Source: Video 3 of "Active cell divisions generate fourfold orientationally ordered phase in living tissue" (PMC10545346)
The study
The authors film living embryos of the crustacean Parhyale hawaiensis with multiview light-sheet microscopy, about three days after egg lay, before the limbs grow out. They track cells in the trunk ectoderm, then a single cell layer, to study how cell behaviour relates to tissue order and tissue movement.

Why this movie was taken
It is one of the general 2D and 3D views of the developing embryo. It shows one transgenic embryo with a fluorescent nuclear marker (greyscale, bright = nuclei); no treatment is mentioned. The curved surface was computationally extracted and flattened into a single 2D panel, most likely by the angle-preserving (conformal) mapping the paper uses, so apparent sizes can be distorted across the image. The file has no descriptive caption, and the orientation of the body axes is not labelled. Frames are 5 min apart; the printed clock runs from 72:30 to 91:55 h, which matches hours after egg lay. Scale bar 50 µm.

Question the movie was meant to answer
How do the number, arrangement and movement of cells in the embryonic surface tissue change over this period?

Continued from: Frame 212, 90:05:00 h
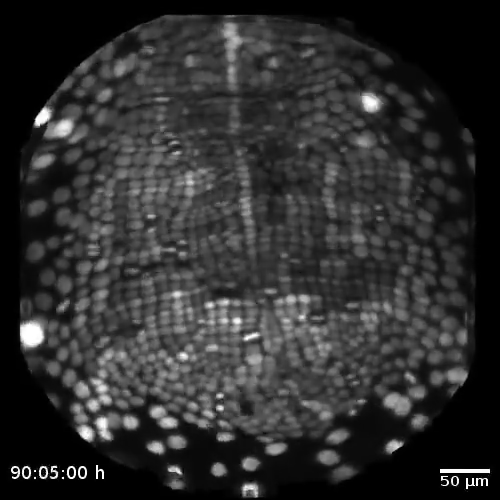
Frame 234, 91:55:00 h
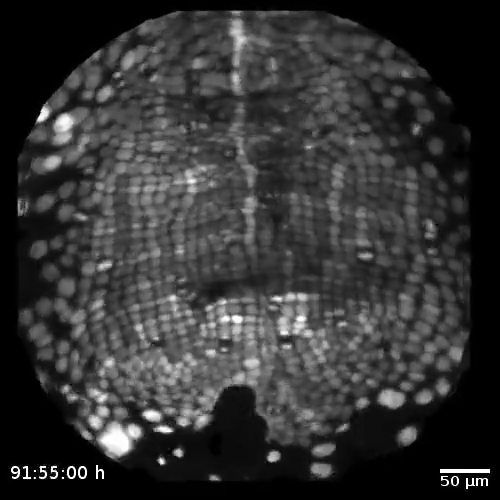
The trunk lattice keeps growing by oriented division, while the posterior patch is interrupted by an unstable notch. The small gap widened by 90:25–90:30 and opened to the margin by 90:35. It then shrank, had almost filled with nuclei at 91:15, and was wide open again by 91:25. Cells cannot plausibly leave and refill a space about 50 µm across within 5–10 min, and neighbouring nuclei neither scattered nor massively condensed. The opening is therefore most likely surface extraction losing the cell layer, not a tear, cell death or a stable fold. Extraction may fail there because the posterior tip is becoming strongly curved, as Parhyale germ bands later flex at the posterior end, but the notch itself does not show bending.

In the young rows, flank figures at 91:20 and end-to-end plates at 91:35 were followed by figures nearer the midline on both sides at 91:55, a partial repeat of flank-to-midline timing. Mid-lattice files stayed intact, so changes at the posterior end have not visibly disturbed the established order. The flank margin again held condensed cells around 90:25–90:40, probably dividing.

Anteriorly, the central file developed a slight kink near the transverse bands, one of which has darkened across the midline. This is consistent with a deepening fold, or with uneven flattening.

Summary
The trunk ectoderm turns a crowded posterior field into a lattice of rows and files, enlarges it by oriented division, and lengthens and narrows it. At 72:30 h order was partial. From the first half hour, lattice cells mostly set metaphase plates along their row and parted along their file, so rows doubled while files persisted. About 93% of plate-like figures in the lattice lay within 30° of the row, against about 44% in the patch. Divisions came in local bursts, often spreading from midline to flank, as in other work on this species (PMC5929908), but partly reversed in the youngest rows from about 84:30 h. At least one spindle apparently turned into line before anaphase (82:20–82:40 h). New rows joined beside the patch. Until about 78 h the whole sheet moved together; from about 78:40 h it stretched axially, and between 83:00 and 84:55 h it narrowed toward the midline. Late on, mid-lattice rows slid toward the head and thin transverse bands formed anteriorly. The gaps in the posterior patch after 88:05 h opened and refilled within minutes and are probably failed surface extraction. A jump at 76:50–76:55 h probably hides an imaging pause of half an hour or more.

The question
The movie answers much of it. Cell number rises: mitoses recur throughout, and detectable nuclei in view increased from about 430 to about 670 by 83:30 h, partly because more tissue entered view; later nuclei were too dim and small to count. Arrangement is answered most clearly: order is partial at 72:30 h, files are continuous by 77:35 h, and a regular grid spans much of the trunk at 84:15 h, with the disordered zone displaced posteriorly. Movement is partly answered. A tracked block of lattice became about 1.5–1.6 times longer between 76:55 and 85:55 h and 10–25% narrower, and the companion 3D view of the same embryo shows the same stretching and narrowing, so flattening is not the main cause. The early shared drift and the co-moving yolk-covering nuclei still obscure flow over the yolk. Unlabelled borders and the lack of lineage tracks prevent separating division from rearrangement.

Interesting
1. Division timing partly reversed in the youngest rows (84:30–85:15, 86:45–87:35 h), running from flank toward midline. Neighbour signalling or inherited cell age could explain it. I am moderately sure of the pattern, not the cause. Lineage tracking, then ablating or delaying one cell, would separate these ideas.

2. Some marginal and yolk-covering cells stayed condensed for 25–60 min, with plates turning, whereas lattice cells often parted within 10–15 min. Slower chromosome attachment, weaker spindle anchoring or larger cell size could contribute. I am fairly sure of the delay. Filming tubulin and a kinetochore marker would test the cause.

3. The lattice narrowed by about 15% between 83:00 and 84:55 h while files stayed continuous and moved closer together (about 16–17 to 14 µm). Cells probably became narrower rather than intercalating, perhaps pulled by axial stretch or squeezed from the flanks. I am fairly sure of the narrowing, not the cause. A membrane label would show cell shapes, and laser cuts would reveal where tension acts.

